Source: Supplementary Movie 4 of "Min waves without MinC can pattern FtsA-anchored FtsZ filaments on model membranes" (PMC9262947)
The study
The authors make E. coli division proteins in a cell-free expression system (PURE) and put them on flat supported lipid bilayers or in droplets, to test how the Min proteins and membrane-anchored FtsZ affect each other. MinD and MinE cycle on and off membranes using ATP; FtsZ polymerizes with GTP and needs an anchor such as FtsA to bind the membrane.

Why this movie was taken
It belongs to the experiments without MinC, the known FtsZ inhibitor. There are no cells. FtsA, MinD and MinE were expressed together from one DNA template for 3 h at 37 °C, then mixed with ATP, GTP, 3 µM purified FtsZ-A647 (magenta) and 100 nM eGFP-MinD (green), and placed on a glass-supported DOPC/DOPG bilayer. Confocal time-lapse at 37 °C, overlaid channels. Two clips from different membrane areas play one after the other; a text card opens the file. Scale bars 10 µm. Frame interval not stated.

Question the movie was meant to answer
When MinD, MinE and FtsA-anchored FtsZ share a membrane without MinC, how is each signal distributed over time, and does this differ between areas?

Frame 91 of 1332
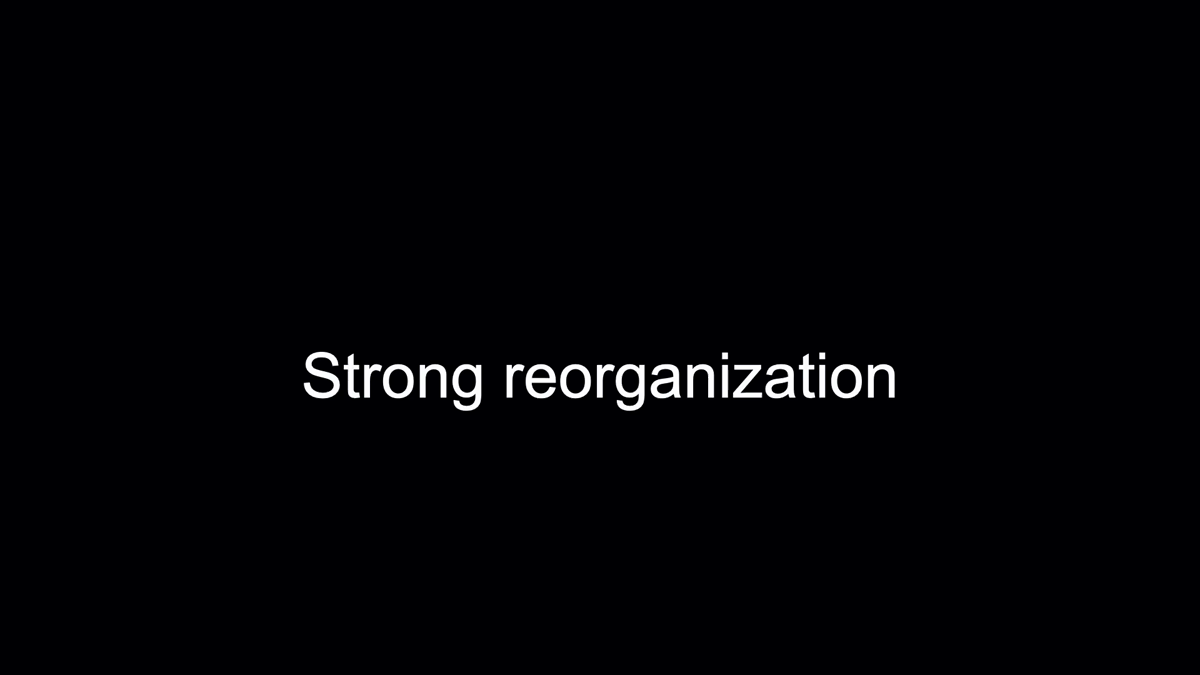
The system is a stripped-down bacterial division machinery rebuilt on a flat lipid bilayer, with no cell around it. MinD, once loaded with ATP, dimerizes and inserts its amphipathic helix into the anionic DOPC/DOPG membrane, recruiting more MinD. MinE then binds it, triggers ATP hydrolysis and releases it to the solution. In other reconstitutions this cycle of cooperative binding and delayed release makes travelling waves or standing oscillations. FtsZ assembles into GTP-dependent, treadmilling filaments, which FtsA, itself an ATP-binding amphipathic-helix protein, tethers to the same membrane. In cells MinC rides on MinD and breaks up FtsZ polymers, keeping the Z-ring away from the poles.

Here MinC is absent, so any effect of the Min cycle on FtsZ must come by another route. In other work MinDE waves alone patterned unrelated membrane proteins, apparently by competing for membrane sites or acting as a moving diffusion barrier [PMC6158289]. eGFP-MinD will report where MinD sits, and FtsZ-A647 where filaments are anchored.

The membrane is not yet in view. The opening card announced MinDE oscillations on areas with distinct FtsZ rings and filaments; this one reads "Strong reorganization". Both are the authors' labels, not evidence, so the state of both proteins is still unknown. The test will be whether FtsZ changes position in step with MinD.

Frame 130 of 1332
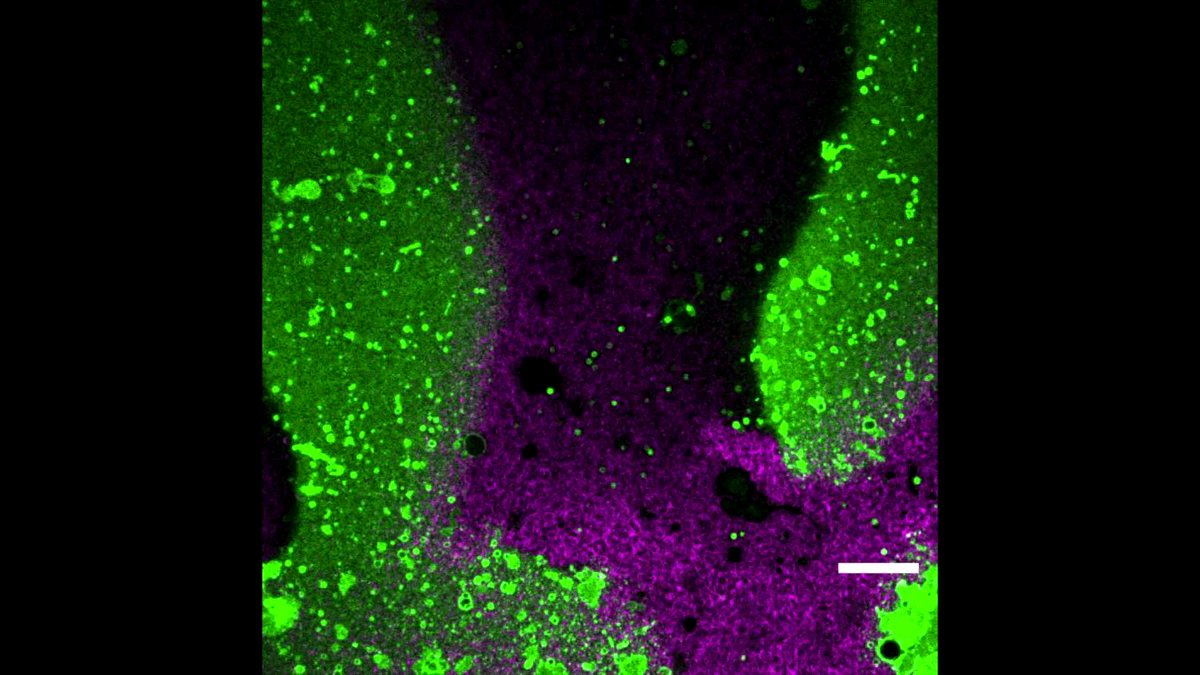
MinD and FtsZ already occupy largely complementary parts of the membrane, so segregation is present without MinC. eGFP-MinD fills domains tens of micrometres wide, and FtsZ-A647 forms a fine filament mesh in the territory between them, suggesting that FtsA is made and anchors it.

The domain borders differ. Along some edges MinD fades gradually and overlaps FtsZ. The flank of another MinD domain is abrupt and adjoins membrane poor in both proteins, beyond which FtsZ gradually strengthens. In other Min reconstitutions MinD builds up gradually at the front of a wave and drops sharply at the rear, where MinE concentrates. The overlapping edges are therefore probably fronts invading the FtsZ mesh, and the empty strip freshly vacated membrane where FtsZ has yet to reassemble. One frame cannot prove this motion, and static lipid or coverage differences remain possible.

Bright MinD dots and rings are probably vesicles adhering to the bilayer; the small holes lacking both proteins may be membrane defects.

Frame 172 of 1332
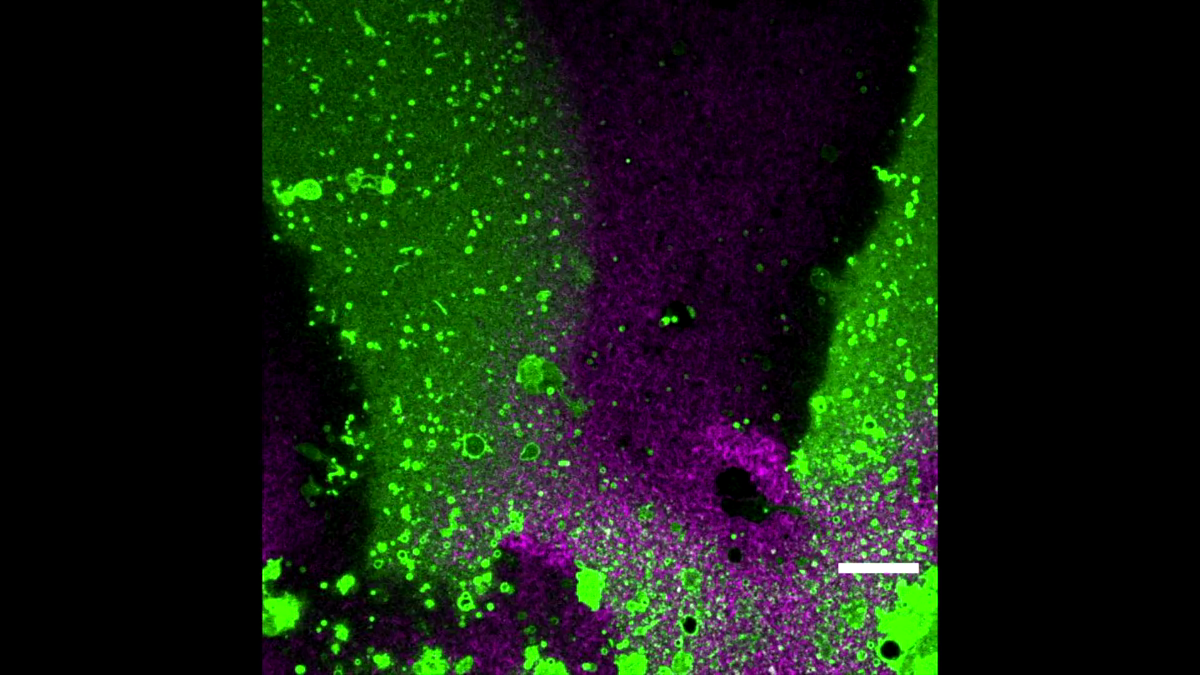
The Min cycle is running as a travelling wave that displaces FtsZ as it goes, which settles the earlier doubt about static domains. The large MinD domain's diffuse front pushed roughly 10 µm into the FtsZ mesh, while the abrupt rears of both domains retreated the same way. Attached lipid structures stayed in place but lost eGFP-MinD as the rear passed, so MinD binds and detaches locally; the membrane is not flowing.

FtsZ-A647 lingers in the invaded zone, most clearly in the speckled lower region, then falls deeper in the MinD domain. MinD accumulation therefore probably outcompetes FtsA-anchored filaments progressively. Behind the rears, the strip stays nearly empty before a faint FtsZ mesh returns, consistent with filaments rebinding from solution. One bright FtsZ patch remained fixed beside a rear, so reorganization is uneven.

One former dark hole filled with MinD as the front arrived, so it was a FtsZ-poor lipid patch rather than a membrane defect.

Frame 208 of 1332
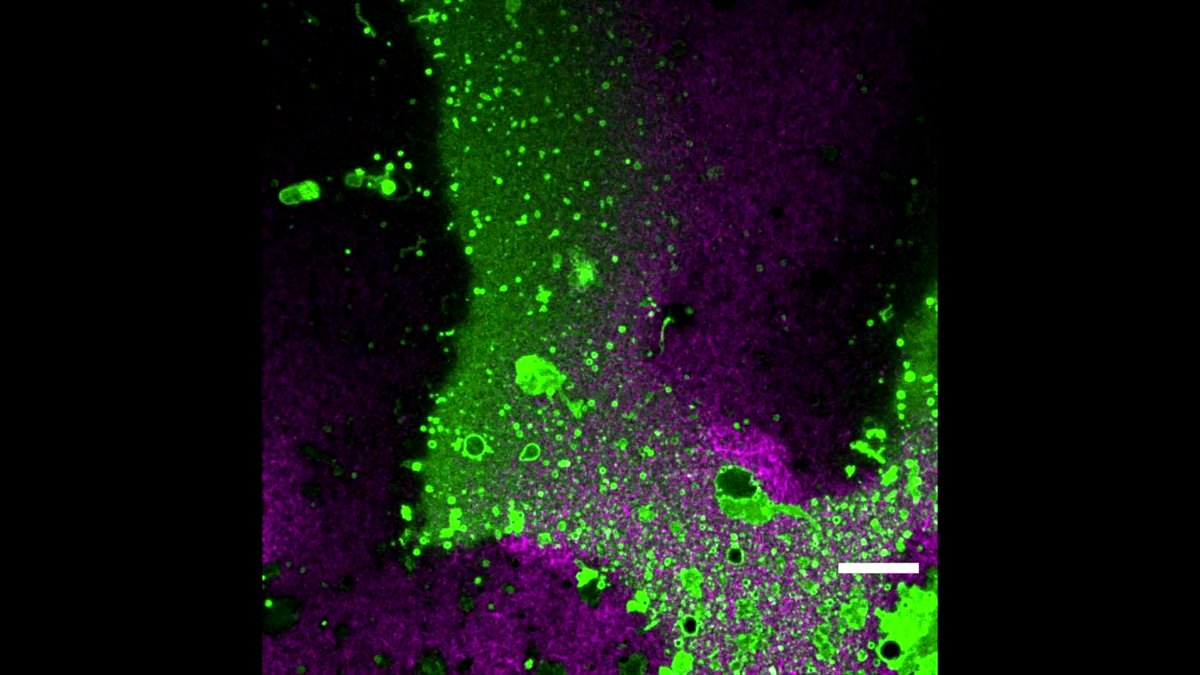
MinD release is outrunning MinD binding in the upper and middle membrane, so the wave narrows there as it travels. The large domain's diffuse front gained roughly 10 µm over FtsZ, while its rear advanced about 20 µm along the upper half and less below; near the lower membrane the front kept pace and the domain widened slightly. In the upper part MinD faded over a broad area before clearing, suggesting that neighbouring membrane reached the MinE-driven release threshold nearly together.

FtsZ returns in the order that MinD left. The lower membrane, vacated earlier, now carries a clear mesh, while the newly cleared upper area is still nearly empty. Recovery starts in place wherever MinD leaves, which supports slow re-anchoring from solution rather than filaments simply being pushed sideways.

MinD quickly filled the lower lobe of the FtsZ-poor lipid patch, exceeding the surrounding speckled membrane, while the upper lobe was mainly outlined. FtsZ may therefore hinder MinD binding too, although different lipid layering could also explain it. The adjacent bright FtsZ patch persists, its filaments apparently harder to displace.

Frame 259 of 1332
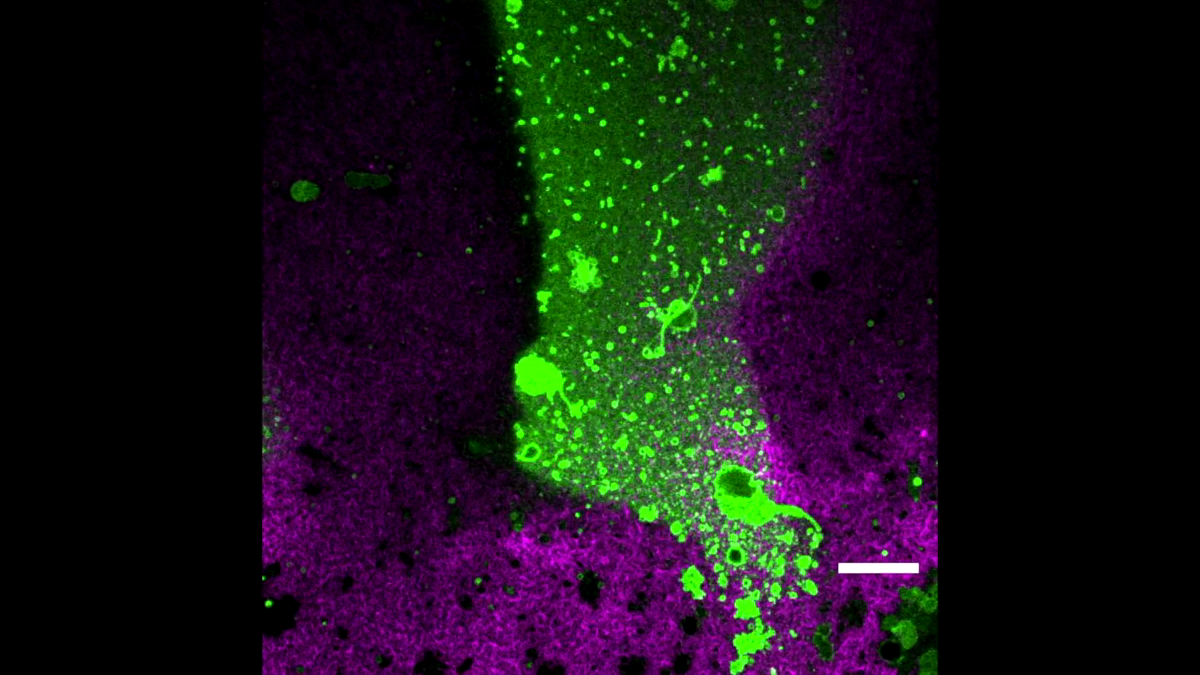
MinD binding now overtakes release in the upper membrane, so the wave widens there again. The front advanced about 25 µm through the faint, recently returned FtsZ mesh near the top but much less beside the bright FtsZ patch, while the rear moved roughly 10 µm. Dense FtsZ probably slows MinD binding, although the delay since the last MinD release also differs. The patch is not immune: MinD is now entering it and FtsZ is shrinking there.

Below, release dominates. MinD left much of the speckled membrane, and a strong FtsZ mesh appears close behind the rear. The upper rear still trails an empty strip, with only faint mesh further back. FtsZ had overlapped MinD in the speckled area, so leftover filaments may seed faster recovery.

MinD lingered briefly at an attached ring as the rear passed, suggesting that local lipid structures delay release. A second FtsZ-free patch was outlined, then partly filled by MinD.

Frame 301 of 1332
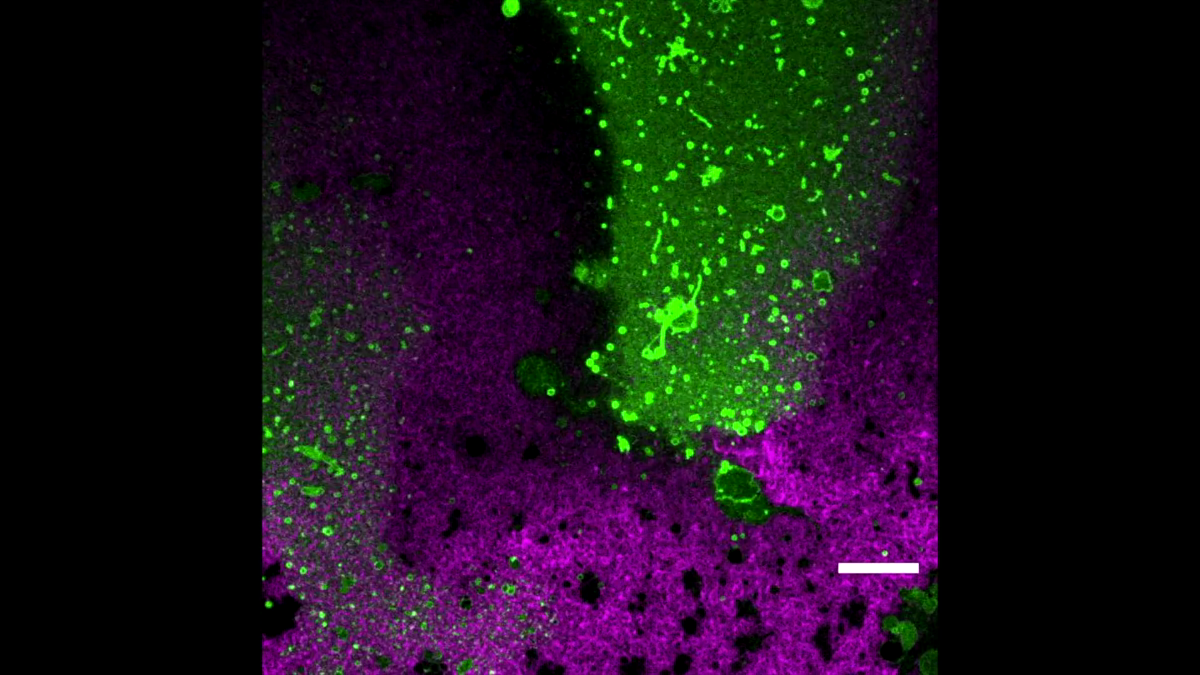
A new Min wave is starting while the large one moves on, so FtsZ has only a limited window to rebuild. It is the third MinD pulse in this area, since the domain that left early preceded the large one; I call the large domain the first wave and this the second. eGFP-MinD has spread roughly 15 µm into the recovered FtsZ mesh from the side the first wave left earliest, and along the lower membrane. It appears as lit vesicles and thin haze, with FtsZ-A647 still present beneath. MinD has therefore probably begun binding before it can displace filaments. Whether this front came from outside the view or began locally is unclear.

The first wave's front and rear both advanced about 10 µm through its middle, but its lower tip withdrew. Where MinD entered the bright FtsZ patch, FtsZ fell only by about half, although MinD there became as dense as over cleared membrane; FtsZ is already rising where MinD left. MinD density alone therefore does not decide how much FtsZ is lost, and dense mesh probably resists.

The two large MinD-rich lipid structures stayed bright after the rear reached them, then dimmed quickly one after the other. MinD release there is delayed, then locally cooperative, probably through MinE.

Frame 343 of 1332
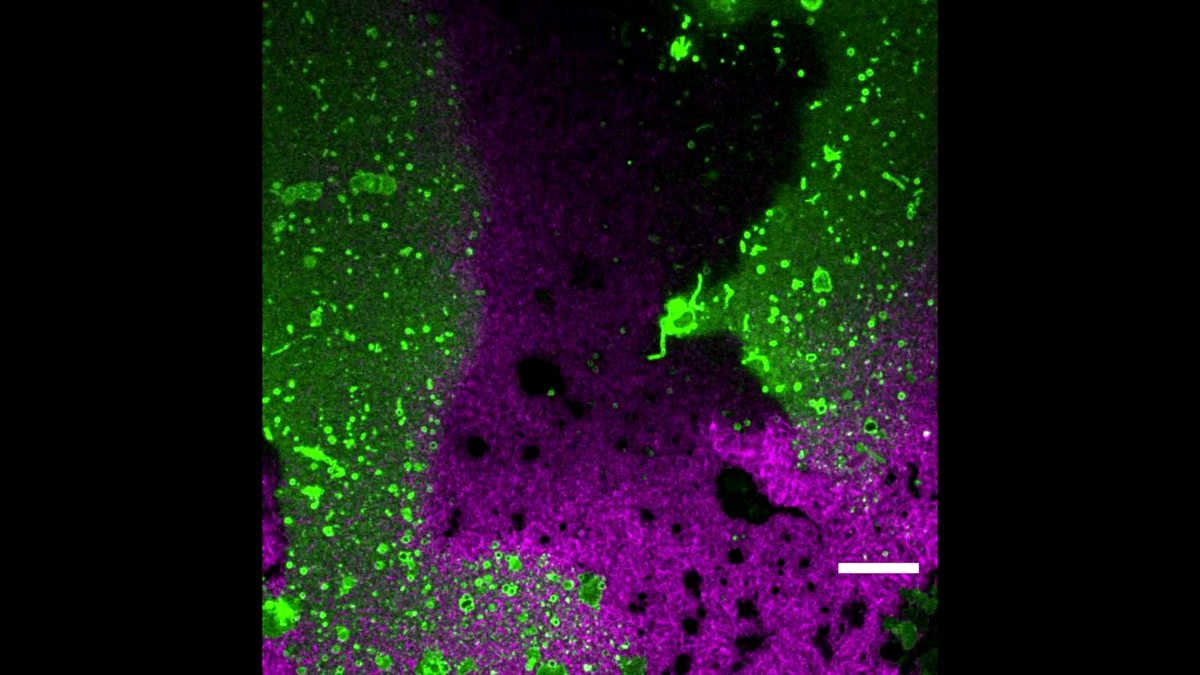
The second Min wave has matured from a sparse haze into a dense MinD domain, while release accelerates in the first. MinD strengthened almost together along the upper membrane, where its edge jumped roughly 20 µm and the faint FtsZ mesh dimmed. Lower down the front gained about 5–10 µm, and dense FtsZ still overlaps MinD there, supporting gradual displacement that dense mesh resists. A small, sharp-edged MinD-free strip, already holding FtsZ in its lower part, now opens behind this domain, probably its own rear.

In the first wave, MinD cleared the upper membrane abruptly over a broad area. Vesicles there stayed lit briefly before dimming, and the large lipid structure still holds a tongue of MinD on the adjoining bilayer. It probably slows local release, bending the rear around it. FtsZ is recovering in the corridor between waves, but not yet in the newly cleared area.

The FtsZ-free patches beside the first wave lost MinD yet gained no FtsZ. Their lipid state or layering, rather than MinD competition, probably excludes filaments.

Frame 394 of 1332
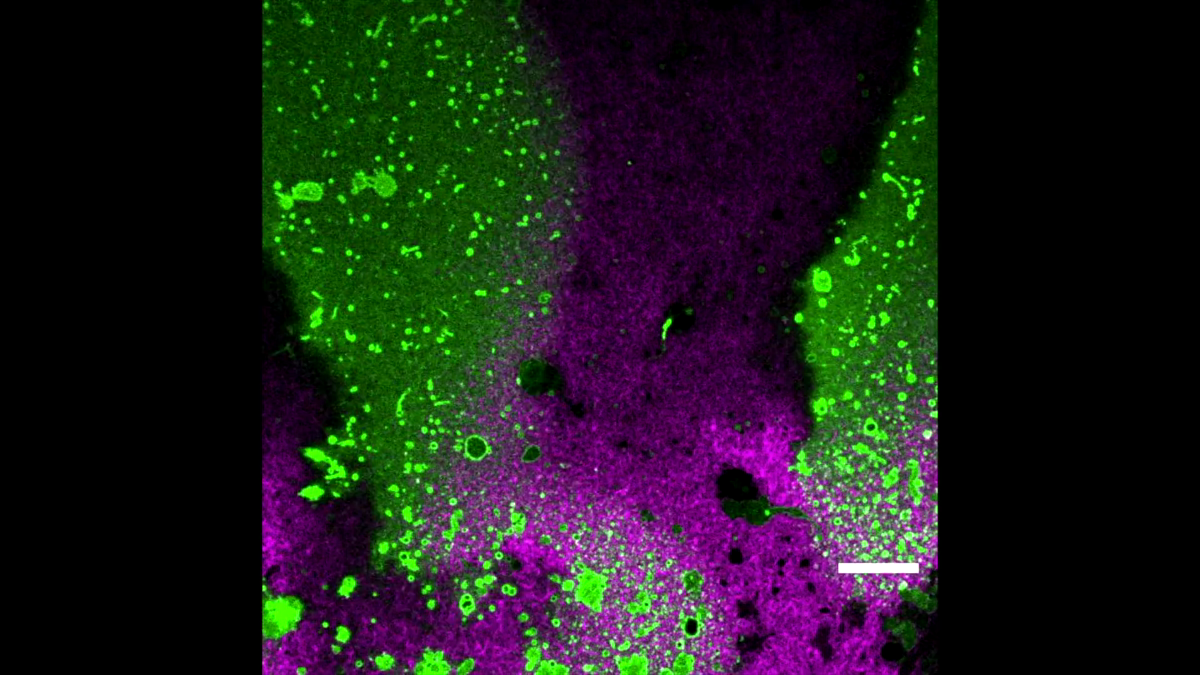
A second full Min pulse now crosses the same membrane, with FtsZ rebuilding between pulses, confirming that the small strip behind the second domain was its rear. MinD returns to a given site roughly 230 frames after its previous arrival. The second wave's front advanced about 10 µm and FtsZ-A647 fell behind it. Its rear followed over a similar distance, and the lower membrane it vacated carries FtsZ again, though more dimly than before MinD arrived.

At the same stage one cycle earlier, MinD-free membrane carried less FtsZ: the mesh is now about 40% brighter. Filaments are probably still accumulating on the bilayer, although a focus or detection drift is possible.

The first wave's rear retreated roughly 12 µm at the top and less lower down, but its lower tip spread about 10 µm into dense FtsZ, as haze and lit vesicles. The area cleared abruptly earlier regained a faint, broadly uniform FtsZ mesh; only a narrow strip behind the rear remains empty. Such even recovery favours re-anchoring from solution.

The large lipid structure lost most of its MinD quickly, leaving a FtsZ-free patch and a tubule that still holds MinD. Other FtsZ-free patches acquired MinD rims or faint filling as fronts arrived, so they exclude FtsZ yet still join the Min cycle.

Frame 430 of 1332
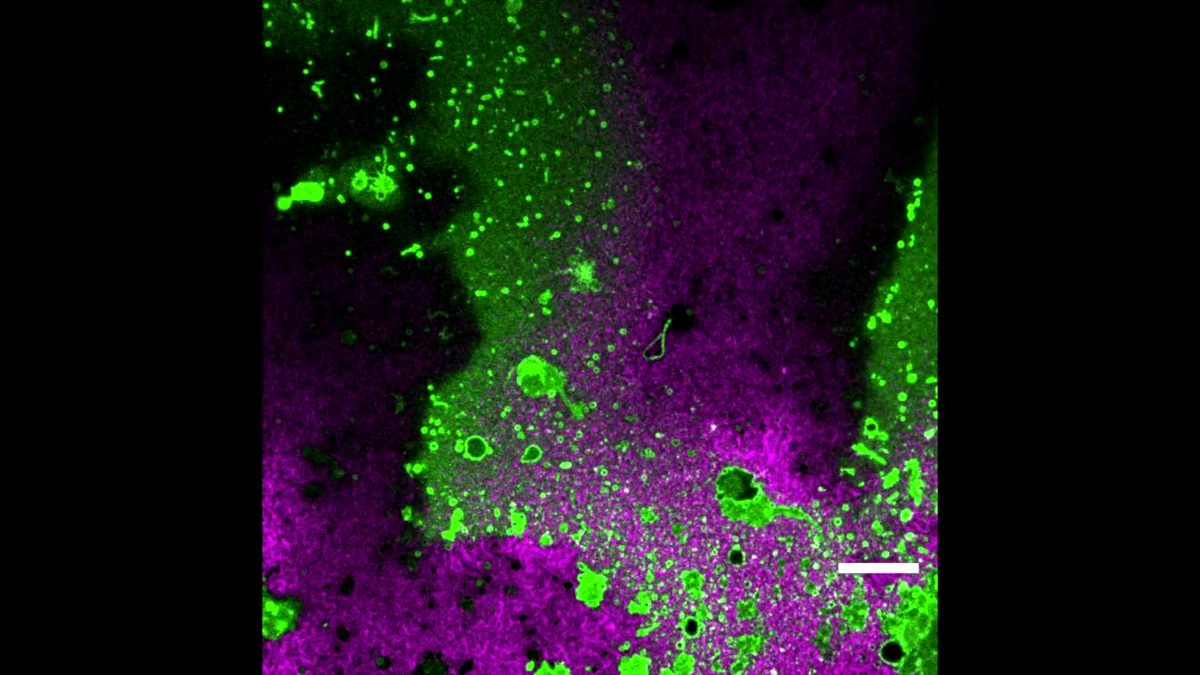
MinE-driven release now outpaces MinD binding in the second wave. Its rear swept about 20 µm through the middle while its diffuse front gained roughly 8–10 µm. Release did not only advance from the edge: the MinD domain dimmed in broad interior patches that then joined the rear, as in the first wave, suggesting neighbouring membrane reaches the release threshold nearly together. The large attached lipid structures again keep MinD, with a halo on the adjoining bilayer, while another cluster behind the rear lost its MinD piece by piece.

FtsZ-A647 is still nearly absent where MinD has just left, faint where it left slightly earlier, and strong along the lower membrane, where MinD had overlapped it without clearing it. There, MinD haze and lit vesicles now bridge the two waves over still-bright FtsZ, so co-occupancy precedes displacement.

FtsZ-free patches filled quickly with MinD, and the two-lobed one repeated its order, lower lobe first. This repeatability favours a fixed lipid property that tunes MinD binding.

